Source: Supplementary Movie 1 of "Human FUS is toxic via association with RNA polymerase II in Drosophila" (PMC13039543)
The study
FUS is a DNA/RNA-binding protein linked to ALS and frontotemporal lobar degeneration. The authors overexpress human FUS in flies and ask where in the cell it acts and what it works with when it harms neurons.

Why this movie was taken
It is part of the description of how FUS behaves inside the nucleus. Wild-type human FUS with an N-terminal monomeric GFP tag (mGFP-FUS) is driven by fkh-GAL4 in larval salivary glands, chosen because their nuclei are very large (about 20 µm across) with large, compacted chromosomes. Glands from wandering third-instar larvae were dissected and imaged live in Schneider's medium at room temperature by confocal microscopy (60x oil objective). Single panel. Only GFP is shown, pseudocoloured with the FIRE look-up table (black/blue/purple low, red to yellow/white high); DNA is not labelled. No photobleaching in this movie. One image every 1.02 s, clock in seconds from 0.00 to 60.18; scale bar 10 µm. A companion movie shows mGFP fused only to the FUS nuclear localisation sequence, as a control.

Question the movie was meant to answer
How is mGFP-FUS distributed within a living nucleus, and does that distribution change over about a minute?

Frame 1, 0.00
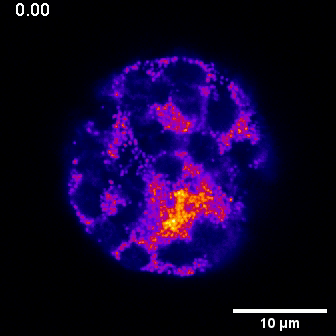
This is a single salivary gland nucleus. Its cell has replicated its DNA many times without dividing, so each polytene chromosome is a cable of aligned chromatids several micrometres thick, and the nucleoplasm fills the channels between the cables. FUS binds RNA and DNA, and it normally works in transcription, splicing and DNA repair. Its C-terminal signal is recognised by transportin, which carries it into the nucleus, while its disordered, prion-like N-terminal region and RGG repeats let it self-associate and, in other systems, condense into droplets.

Here import is effective: mGFP-FUS fills the nucleus and is almost undetectable in the surrounding cytoplasm. Inside, it is strongly uneven. It avoids rounded and elongated domains about 2–4 µm wide, probably polytene arms cut in section, although DNA is unlabelled and one of them could be the nucleolus. It occupies the spaces between them, with a large, dense pool off-centre, smaller islands, and a thin broken layer beneath the nuclear envelope. Within these spaces the protein looks granular, with submicrometre puncta most distinct where the pool thins out. These may be small FUS assemblies, perhaps with RNA, but pixel noise could add grain. The next minute tests whether puncta and territories persist, move, fuse or exchange.

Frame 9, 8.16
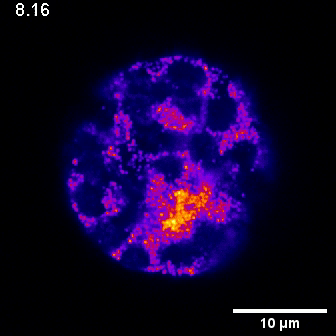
MGFP-FUS is dynamic at small scale and stable at large scale. Over these 8 s the dense pool keeps its outline and its brightest core, and the islands, peripheral layer and excluded domains stay in place. Within the islands, channels and outer parts of the pool, however, the puncta rearrange between successive one-second images, so their fine patterns match only about halfway (correlation near 0.5). The core behaves differently: its fine texture is nearly the same from one image to the next (about 0.9). FUS there may be packed more tightly or held longer, or many overlapping assemblies may average out. Beside the sparse channel, a beaded strand along the edge of an excluded domain becomes more continuous, though particles passing through the focal plane could do this.

The puncta are probably small, mobile FUS assemblies jostling within channels that the chromosomes bound; at this frame rate I cannot follow individuals. Detector noise now looks a weaker explanation for the grain, because dim bridges between excluded domains stay smooth while similarly bright regions are punctate. No puncta visibly fuse or grow into large droplets. A steady pool need not be static: molecules could exchange through it unseen.

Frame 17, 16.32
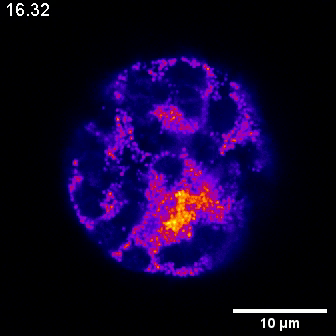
MGFP-FUS keeps reshuffling inside fixed territories, and local gains and losses reverse instead of building up. The beaded strand along the small excluded domain above the pool has thinned to a dim, broken arc, so its earlier filling-in was a fluctuation, not growth of a stable bridge. In the central island the bright grains are now mostly at one end and the end facing the pool is dimmer, yet the island keeps its place and roughly its outline. This fits assemblies shifting within a pocket or moving slightly out of focus.

The excluded domains stay empty, and the pool's brightest core holds its shape for another 8 s. The simplest reading is that the chromosomes, as nearly fixed obstacles, set where FUS can go, while small assemblies move locally between them. Weak binding to RNA or to chromosome surfaces could slow them too. Unassembled FUS would normally diffuse too fast to resolve as puncta here. There is still no sustained coarsening into larger droplets.

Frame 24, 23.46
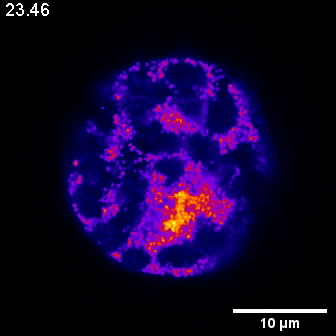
MGFP-FUS assemblies keep redistributing along the same routes, which strengthens the idea that the surrounding chromosomes define those routes. The arc over the small excluded domain, thin and broken at 16 s, has refilled into a nearly continuous beaded strand over the last few seconds. It follows almost the same border as before, as expected if particles repeatedly enter a narrow channel, although a slight shift of the channel into focus could look similar. In the central island the brightest grains have spread from the far end toward the middle, so the earlier imbalance was also temporary.

The pool's edges are more changeable than its centre: its outer arm beside the nuclear margin became roughly 10% brighter by about 19 s and is still brighter, although its reach has not changed, while the opposite flank is slightly thinner. More FUS has therefore entered, or come into focus in, the same space. The bright core again keeps its shape. That stability could reflect a wide chromosome-free space, FUS held by RNA or self-association, or both; exchange through it remains untested. Puncta still show no net growth into larger droplets.

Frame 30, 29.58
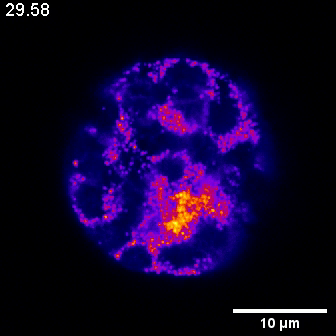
MGFP-FUS still shuffles within the same overall territories, and its fine borders look slightly flexible. The beaded arc over the small excluded domain, nearly straight at 23 s, bows away from the pool by about 0.2–0.3 µm at 28–29 s. That is close to the resolution limit, and the arc bowed as much briefly near 18 s, so this is probably another fluctuation: particles sample different parts of a channel, or a chromosome edge shifts slightly. The domain beneath does not clearly change shape. The chromosomes still act as nearly fixed obstacles for the whole nucleus, but the movie cannot say how rigid their edges are.

At the opposite side of the pool, puncta have partly refilled a thin oblique path to a bright spot at the nuclear margin. This path was continuous at the start and nearly empty around 23 s, so pool and periphery connect through a narrow gap whose occupancy varies, though the direction of any flow cannot be read. The spot at its end stays bright throughout, even while the path is nearly empty, so FUS can persist at a marginal site. The pool's outer arm keeps its reach and brightness. The core persists, and small assemblies still show no net coarsening after half a minute.

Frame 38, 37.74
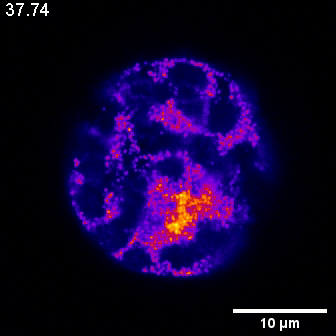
MGFP-FUS territories now look like parts of a connected network whose narrow links fill and empty. Over the last few seconds the central island has extended a tapering tail along the edge of the large excluded domain, and a thin strand now nearly joins it to the neighbouring peripheral pool. Meanwhile the strut from the dense pool to the nearby nuclear margin has broken near the margin, while the adjacent oblique link, which refilled earlier, persists. Assemblies probably enter and leave gaps between chromosomes only slightly wider than themselves, though a small chromosome shift or focus change could reveal or hide a link.

The beaded arc flattened at about 33–36 s and bows slightly again now, while reaching puncta in the sparse channel. Its bowing therefore comes and goes within seconds, consistent with small boundary fluctuations. The excluded domains and the pool's core persist. These links make exchange between territories plausible, but the movie cannot show net transfer. Puncta still show no coarsening.

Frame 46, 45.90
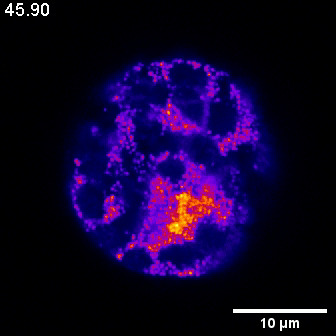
MGFP-FUS continues to open and close its narrow links, now clearly within a second or two, which suggests thermal jostling of assemblies rather than directed traffic. The central island's tail shortens at about 39 s, then returns; near 44 s a thin strand again nearly reaches the peripheral pool along the same edge, and by the end of this interval it has split into separate beads. A route that refills in the same place is probably a real gap, though transfer through it is not seen. At the dense pool's edge, the two links to the nuclear margin have swapped: the strut that had broken reaches the peripheral layer again, while its persistent neighbour has broken into beads. The arc over the small excluded domain has also split at its top.

The island's far end dims by about a quarter between the last two images, too abruptly for slow remodelling; particles leaving the focal plane could explain it. By contrast, the smooth, dim bridge between the larger excluded domains barely changes. It may hold unassembled FUS or be out-of-focus signal. The core and excluded domains persist, and puncta show no coarsening.

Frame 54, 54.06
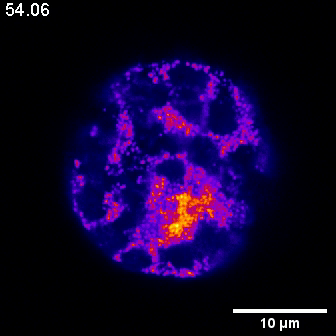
MGFP-FUS refills the same narrow routes it had vacated, so these are probably lasting gaps between chromosomes whose occupancy fluctuates. The arc over the small excluded domain, split at 46 s, closes into a nearly continuous beaded strand by about 50 s and again meets puncta in the sparse channel. Beneath its flicker the arc has also filled slowly: it now holds about 30% more of the nuclear signal than in the first seconds. Either the gap has widened and takes up more FUS, or it has moved slightly further into focus. Both links from the dense pool to the nuclear margin are now largely filled, so their earlier swap was probably coincidence rather than alternating traffic.

A few puncta also lie along the large excluded domain, almost joining the central island to the peripheral pool, and this route too is fuller than early in the movie, though transfer is still unseen. The island's far end has recovered, partly within a second and fully over about six seconds, so some particles may have left focus briefly while others returned more slowly. The pool's core persists, and puncta show no coarsening. Passive jostling fits, but ATP-dependent stirring is untested.

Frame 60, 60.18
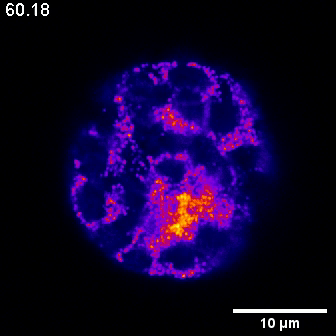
MGFP-FUS ends the minute in the same territories, while its fine borders still reshape. Over the last few seconds the pool's oblique link to the nuclear margin has narrowed into a thin beaded strand as the protein beside it thinned. On the opposite flank, a faint curved line of puncta traces the edge of an excluded domain. A similar line lay close by at about 22–23 s, so this is probably another narrow gap beside a chromosome that fills, or comes into focus, from time to time. The arc over the small excluded domain stays largely closed, while the central island again stops short of the peripheral pool.

So the distribution is stable over micrometres but changes below a micrometre within a second, without net coarsening. The core is the exception, because even its fine texture changes little between images. I called the puncta mobile assemblies, but one-second sampling cannot distinguish movement from repeated formation and dissolution. The chromosomes probably set the large pattern. The NLS-only control should show whether the granularity depends on FUS itself; photobleaching would be needed to test exchange through the persistent core.

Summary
Human mGFP-FUS is efficiently imported into this living salivary gland nucleus and occupies the spaces between large excluded domains, probably polytene chromosomes or nucleolus. It forms a dense off-centre pool, smaller islands and a broken layer beneath the nuclear envelope, already present at 0.00 s and recognisable at 60.18 s. In the islands and channels, submicrometre puncta rearrange between one-second images. Narrow links fill and empty along recurring routes. The arc over the small excluded domain is thin and broken at 16.32 s, bowed at 29.58 s, split at 45.90 s and largely closed by 60.18 s; beneath this flicker it gains about 30% of signal over the minute. The pool's links to the nuclear margin break and refill, while its core keeps its area (8–9 µm²) and most of its fine texture. A few bright sites at the nuclear margin also persist throughout.

The simplest model is that chromosomes set the large pattern and small FUS assemblies jostle, or form and dissolve, in the gaps. The nucleus drifts by about 0.5 µm, and the fluctuations remain after correcting for this; small focus changes could still contribute to individual links. Puncta show no net coarsening into larger droplets.

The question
In this nucleus, mGFP-FUS is uneven and granular: it fills interchromosomal-looking spaces, is densest in one pool, and avoids large domains. Over a minute the distribution is stable over micrometres (compare 0.00, 29.58 and 60.18 s) but changes below a micrometre, seen as rearranged puncta in consecutive images and as the arc at 16.32, 29.58, 45.90 and 60.18 s.

The movie answers the descriptive question clearly for one optical plane of one nucleus. The companion movies, each also one nucleus, add to it. mGFP with only the nuclear localisation sequence is smooth, enters the chromosomes, whose bands are only partly dimmed, and is reduced mainly in a nucleolus about 9 µm wide. Granularity and strong exclusion therefore come from the FUS part, not from import or the tag. After photobleaching about 44 µm² of a pool in another mGFP-FUS nucleus, signal returns first at the edge, reaches about 20% by 50 s and about 30% by two minutes, and the neighbouring pool dims to roughly half. FUS thus exchanges through a pool that keeps its shape, but slowly. By contrast, the Drosophila protein EAST-GFP occupies the extrachromosomal nucleoplasm of the same tissue and recovers extremely fast (PMC1853232). DNA is unlabelled, so the chromosomal identity of the excluded domains remains inferred, and slow exchange does not by itself identify a liquid or gel.

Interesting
First, the puncta show no net growth despite overexpression and crowding. RNA binding or chromatin confinement may limit fusion; in simulations of nucleoli, the chromatin network hinders droplet coarsening (PMC8613291). The puncta may instead be transient clusters near the resolution limit. I am confident about the missing growth over this minute, but not its cause. Faster volumetric imaging, RNA-binding mutants and acute transcription block would test this.

Second, the dense core keeps not only its position and shape but its fine texture: neighbouring images correlate at about 0.9 there, against about 0.5 in the other territories. FUS could be held there by RNA or self-association, or many overlapping assemblies could average out in a deep space. Persistence is clear; retention is a guess. The companion bleaching shows that a persistent pool can still exchange. DNA and RNA labels, and bleaching the core and its surroundings separately, would separate these.

Third, a dim bridge between excluded domains stays smooth while similarly dim regions are punctate. The smooth NLS-only control shows that diffuse protein can look like this, so the bridge may hold unassembled FUS, but chromosome-bound FUS or out-of-focus signal is also possible. Confidence is low. Z-stacks with labelled DNA, then fluorescence correlation spectroscopy in both regions, would tell.

